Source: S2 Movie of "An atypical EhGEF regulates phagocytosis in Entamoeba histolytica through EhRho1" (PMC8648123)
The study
The authors examine EhGEF, a putative, unconventional guanine nucleotide exchange factor picked out in a screen for proteins that bind the small GTPase EhRho1. They ask where it is in amoebic trophozoites and whether it has a role when the amoebae take up other cells.

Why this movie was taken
It is one of three live-imaging movies that use different targets (red blood cells, dead CHO cells, live CHO cells). Here the targets are heat-killed Chinese hamster ovary (CHO) cells. Green is EhGEF with GFP fused to its N-terminus, expressed in the trophozoites; red is a CellTracker dye loaded into the CHO cells (called red in the results, orange in the methods). Single view, both colours overlaid. Methods for live imaging: Zeiss LSM780, 63x oil objective, 35 °C. The printed clock runs from 0 to 21 s over 8 frames, about 3 s apart if evenly spaced. No scale bar in the frames.

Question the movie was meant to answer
Where is GFP-EhGEF in the amoeba while it interacts with a dead CHO cell, and does its distribution change over time?

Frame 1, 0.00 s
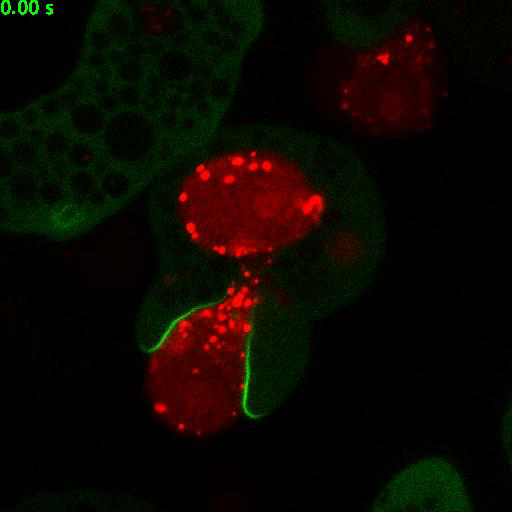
The main trophozoite is partway through engulfing a heat-killed CHO cell, and GFP-EhGEF is concentrated where its membrane grips the prey. *Entamoeba histolytica* ingests dead cells by phagocytosis: surface receptors bind the target, actin polymerises beneath the contact, and a cup extends around the prey, then closes into a phagosome. Rho GTPases direct this actin work, and GEFs switch them on by exchanging GDP for GTP. EhGEF came from a screen for EhRho1 binders, so the movie asks whether it sits at the cup and whether it stays there.

Two pseudopod arms flank the CellTracker-loaded cell, whose far end is still uncovered. EhGEF lines the prey-facing side of both arms and curls around their tips, but fades toward the cup base, where the prey narrows into a neck. The outer surface lacks this line, so recruitment follows contact, and is probably strongest where the cup is still advancing. A second CHO body lies deeper in the same amoeba with no EhGEF rim, which suggests that the protein leaves after internalisation; whether the narrow trail of dye links the two bodies is unclear. A vacuole-filled neighbour has a small EhGEF ring near its edge, possibly a small endocytic cup. GFP reports location only, not exchange activity.

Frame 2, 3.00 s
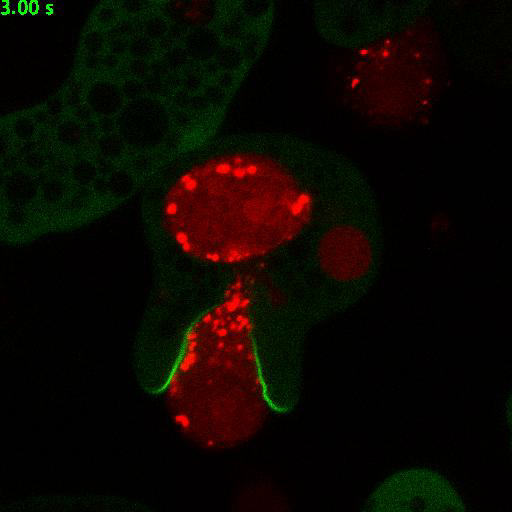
The trophozoite is pushing its cup further around the prey, mainly by extending the arm that lagged behind; the two tips are now nearly level. EhGEF follows that advance: the lagging arm's lining runs to the new tip and carries about a quarter more signal, although its stretch near the cup base has dimmed. The longer arm, which has stopped gaining ground and mainly swings outward as the prey shifts, loses about a fifth of its EhGEF. The total on the cup barely changes. Such a shift within 3 s suggests recruitment where membrane advances and release elsewhere, rather than a fixed coat, though membrane sliding or a tilt in focus could contribute.

The prey is narrower between the arms, and its exposed end sits, if anything, slightly further out, so wrapping and squeezing precede any pulling here. Rho-driven actomyosin could do this, but neither is labelled.

The ingested body still lacks an EhGEF rim, as does a round, evenly dyed compartment, probably an older phagosome drifting into focus. The neighbour's small ring is gone, so it was transient or left focus; a diffuse EhGEF patch has appeared on a different part of its margin, beside the main trophozoite.

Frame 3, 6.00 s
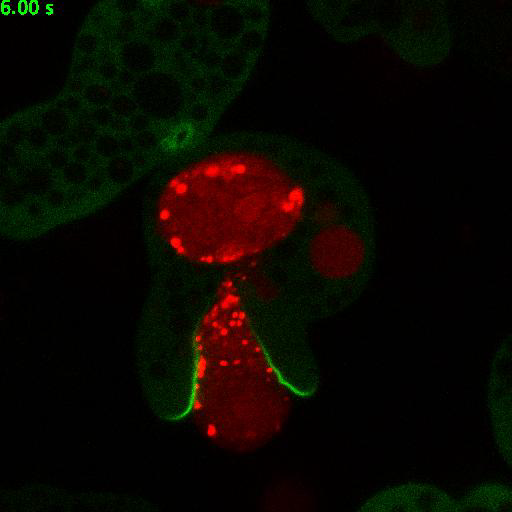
The trophozoite's cup is advancing unevenly: the formerly lagging arm has overtaken the other, while the opposite arm has swung outward with the shifting prey and lies slightly further back. EhGEF follows the advancing arm to its new tip, and its faint stretch near the cup base has largely gone. This repeats the earlier pattern and supports turnover within seconds, although membrane sliding or focus remain possible.

The displaced arm still carries a clear lining, so EhGEF's presence does not by itself mean forward extension, but that lining is shorter and has lost about a tenth of its signal while the advancing arm gained as much. EhGEF is thus shifting toward the arm that moves, with little change in total. At both tips the lining also runs slightly past visible contact, which qualifies my earlier idea that recruitment strictly follows contact; EhGEF probably marks the cup rim too, unless contact lies out of plane. The prey's exposed end still has not been drawn in.

The ingested bodies remain rimless. In the neighbour, a bright EhGEF ring around a dye-free lumen now lies where the diffuse patch was at 3 s. It is a different structure from the 0 s ring, which sat on another stretch of the edge, and is probably an endocytic cup closing within seconds; in other work a macropinocytic event in this amoeba takes 4–5 s (PMC6396940).

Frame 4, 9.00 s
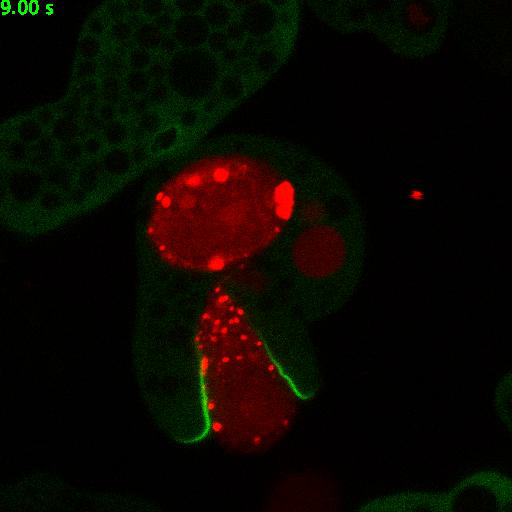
The trophozoite is still driving its leading arm down the prey and now also bending it inward, past the prey's widest visible part. EhGEF runs along this arm to the new, rounded tip and stays strongest in the outer half of the cup, again consistent with recruitment at the advancing rim. The opposite arm gains little ground; its lining has straightened and lies closer to the prey, but carries about an eighth less EhGEF, while the leading arm has gained about an eighth. EhGEF therefore persists where an arm stalls against prey, but thins there. The prey's exposed end still has not moved inward, so this interval shows wrapping and squeezing, probably actin-driven, without intake.

The dye trail from the prey's tapered neck to the ingested body is less continuous, through thinning or a change in focus.

In the neighbour, the small ring has dimmed while its dye-free lumen looks larger. If this is one compartment, EhGEF probably leaves soon after an endocytic cup closes, though focus drift could mimic this. The ingested CHO bodies remain rimless.

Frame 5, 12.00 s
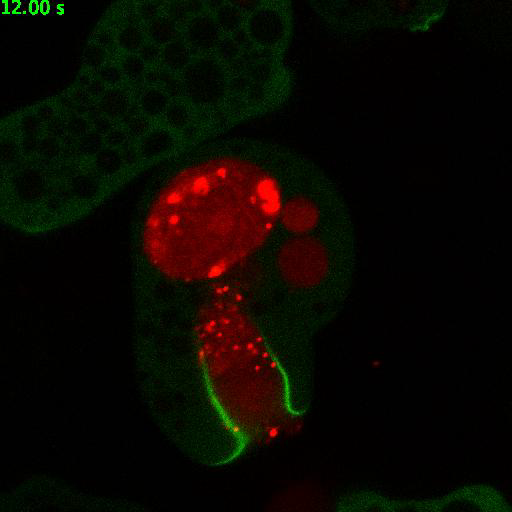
The trophozoite has started to close its cup: both arms bend inward past the prey's widest part, roughly halving the mouth in 3 s. GFP-EhGEF lines both converging arms and curls around their tips, so it stays through narrowing as well as extension. Its total in this plane, nearly steady until now, has risen by about a third, on both arms. More protein may be recruited as the mouth narrows, but the broader, hazier line at the leading tip suggests that the rim slopes through the optical plane, which would add signal too. The inner ends of the lining have barely moved, so this interval adds little to the case for release behind the rim.

The prey is now pinched at the mouth and fuller near the cup base, and its exposed end has shrunk and drawn slightly inward. This first hint of intake after wrapping fits an actomyosin squeeze, though myosin is unseen.

The neighbour's ring has gone, and a dye-free compartment near its place has no rim, consistent with EhGEF leaving a small endosome within about 6 s. Elsewhere its edge shows a first, faint EhGEF line. In another amoeba, EhGEF marks a ragged, withdrawn edge with no prey visible there, so enrichment may also accompany membrane folding or ruffling, unless contact lies out of plane. A second small dye-filled compartment, now in focus, also lacks a rim.

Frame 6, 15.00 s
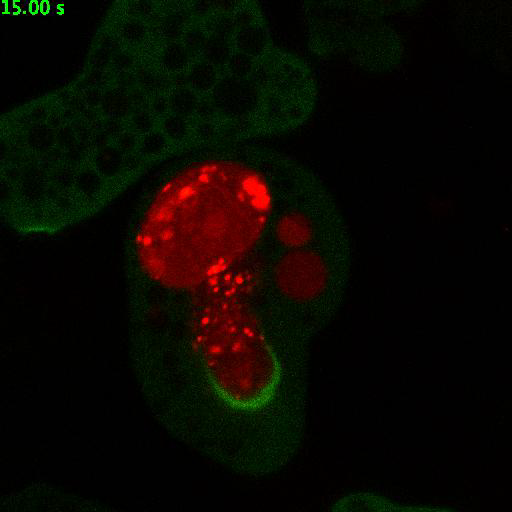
The trophozoite has closed its cup over the CHO cell, at least in this plane: the two arms have merged into continuous cytoplasm beyond the prey, after halving the mouth in the previous interval. The prey's outer end has rounded and moved clearly inward, by about a quarter of the prey's length, while the amoeba's own end has not retracted. Intake thus accompanies closure, probably through actomyosin contraction around the rim, although the prey's section has also shrunk by about a third, so some of it has probably left the plane.

GFP-EhGEF has joined into one cap over the last-enclosed end. The sides toward the neck have dimmed, the curls onto the outer surface are gone, and the total in this plane has fallen by nearly half, so loss may already be under way as the cup seals. What remains is densest where membrane closed last, as reported for EhPTEN1 in amoebae taking up dead CHO cells (PMC9122207). The cap's breadth probably reflects sloping membrane; scission is not resolved, and the mouth could remain open out of plane.

Dye granules again bridge the prey and the rimless large body. Each still shows its own nucleus-like centre, and the inner one is more brightly dyed, so they are probably two CHO cells taken up one after the other, although a single constricted cell with two nuclei is not excluded.

The neighbour extends a lobe without EhGEF enrichment, so protrusion alone does not recruit it, yet the prey-free patch on its opposite edge has brightened.

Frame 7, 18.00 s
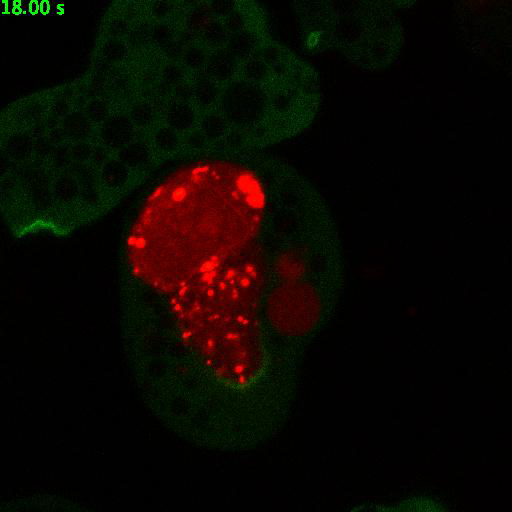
The trophozoite is shedding GFP-EhGEF from the newly enclosed prey: within 3 s of apparent closure, the dense cap has faded to a thin, patchy remnant at the last-sealed end, with only about a tenth of its signal left. EhGEF therefore seems to persist through sealing and then leave quickly, probably as actin disassembles and the phagosome matures. EhPTEN1 likewise disappears from the closing side soon after dead CHO cells are enclosed (PMC9122207). Bleaching is unlikely, because the cytoplasm has not dimmed and EhGEF brightens in a neighbour at the same time, but focus may contribute.

The prey's last-enclosed end lies further inward, but the amoeba's own end has retracted even more, so whole-cell shortening can account for the shift without further intake. The prey's neck has broadened, leaving a short wedge against the rimless large body. This could be relaxation of the squeeze, but the prey's nucleus-like centre has left view and granules fill the section, so a different slice is being seen.

In the neighbour, the EhGEF patch has spread along a now-notched edge without visible prey, and another amoeba shows a small dye-free EhGEF ring. Both suggest recruitment to inward-folding membrane, possibly macropinocytic, as well as to prey.

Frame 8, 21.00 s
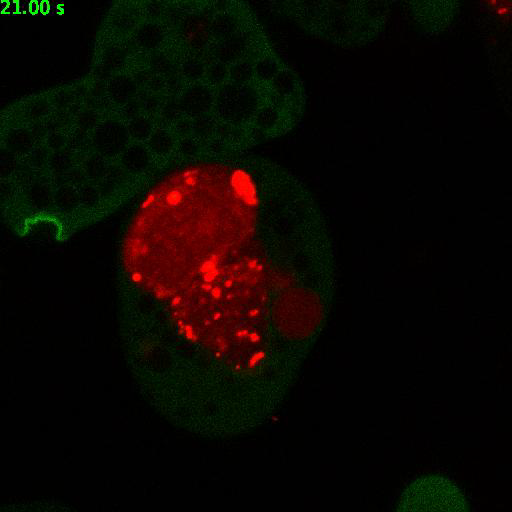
The trophozoite has now cleared GFP-EhGEF from the enclosed CHO cell: the thin remnant at the last-sealed end is gone, leaving the phagosome surface scarcely brighter than the cytoplasm. EhGEF therefore marks the advancing and closing cup and is largely lost within about 6 s of apparent closure. The neighbour's bright EhGEF argues against general bleaching, though a focus shift could remove the last trace. The prey's sealed end is blunter and has moved inward, but the amoeba's own end retracts by a similar amount, so this is probably whole-cell shortening rather than further intake.

The neighbour has folded its EhGEF-marked edge into a deeper, narrower cup, lined sharply from base to both tips. EhGEF was already there as a faint line at 12 s and a clear patch at 15 s, while the edge was still nearly flat, so recruitment precedes deep invagination. This young cup still has EhGEF at its base, unlike the older prey cup, consistent with later release there. No dyed prey is visible, so it is probably macropinocytic, although unlabelled or out-of-plane prey is possible. The other amoeba's small ring has gone within 3 s, through release or a change of plane.

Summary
*Entamoeba histolytica* engulfs dead cells by pushing a cup of membrane around them, in other work an actin-driven process directed by Rho GTPases. GEFs activate these GTPases. Here a trophozoite begins with a heat-killed CHO cell half enclosed. From 0 to 9 s its two arms advance unevenly, squeezing the prey while the exposed end stays out. GFP-EhGEF lines the prey-facing membrane and arm tips, and is weak near the cup base. Its total on the cup stays nearly constant, but the advancing arm gains over half again while the other loses over a third. By 12 s the arms bend inward, and by 15 s they have merged in this plane. The prey moves inward as they close, probably through actomyosin contraction, which is unlabelled; its later shift accompanies whole-cell shortening. EhGEF forms a cap over the last-enclosed end at 15 s, thins to about a tenth by 18 s and is gone by 21 s. A neighbour meanwhile turns an EhGEF-marked edge (faint at 12 s, clear at 15 s) into a cup without visible prey (21 s). EhGEF thus probably joins membrane while it is being shaped, then leaves.

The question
GFP-EhGEF sits at the phagocytic cup, and its distribution changes. It lines both arms and their tips (0–12 s), shifts toward the advancing arm (0–9 s), caps the closing end (15 s) and is lost within about 6 s of apparent closure (18–21 s). The movie answers location and timing clearly for this one event, best in the 0, 12, 15 and 21 s frames. It answers only partly when EhGEF first arrives, because the cup had already formed, and when the phagosome seals, because there is one optical plane and no membrane marker. It does not show whether EhGEF is active or needed for uptake.

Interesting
1. A prey-free cup. EhGEF marks the neighbour's nearly flat edge before it folds deeply, so it may also serve macropinocytosis. The sequence is clear; the absence of prey is less certain. Amoebae in the study's live-CHO movie also have EhGEF-lined notches without dyed prey, and another amoebic GEF, EhFP10, marks both macropinocytic and phagocytic cups (PMC6396940). Fluid-phase dextran with fast z-stacks would test this.

2. One prey or two? The bodies are linked by a narrow granule trail at 0 s and broadly joined by 21 s. Each has its own nucleus-like centre, and they differ in diffuse dye, so two CHO cells swallowed in turn is likelier than one constricted cell. A dividing or binucleate cell could look similar, and the broad junction may be a different slice. Membrane and nuclear labels in 3D would decide.

3. Rapid loss after closure. Sealing may trigger EhGEF release. The loss is fairly certain, the trigger a guess. In the study's red-cell movie the EhGEF rim also fades after enclosure, more slowly, while the prey dye stays bright, so there focus is an unlikely cause. EhPTEN1, which degrades PI(3,4,5)P3, also leaves soon after dead CHO cells are enclosed (PMC9122207). EhGEF imaged with actin, PI(3,4,5)P3 and PI3P probes, plus a pH-sensitive prey dye to time sealing, would show what its departure follows.

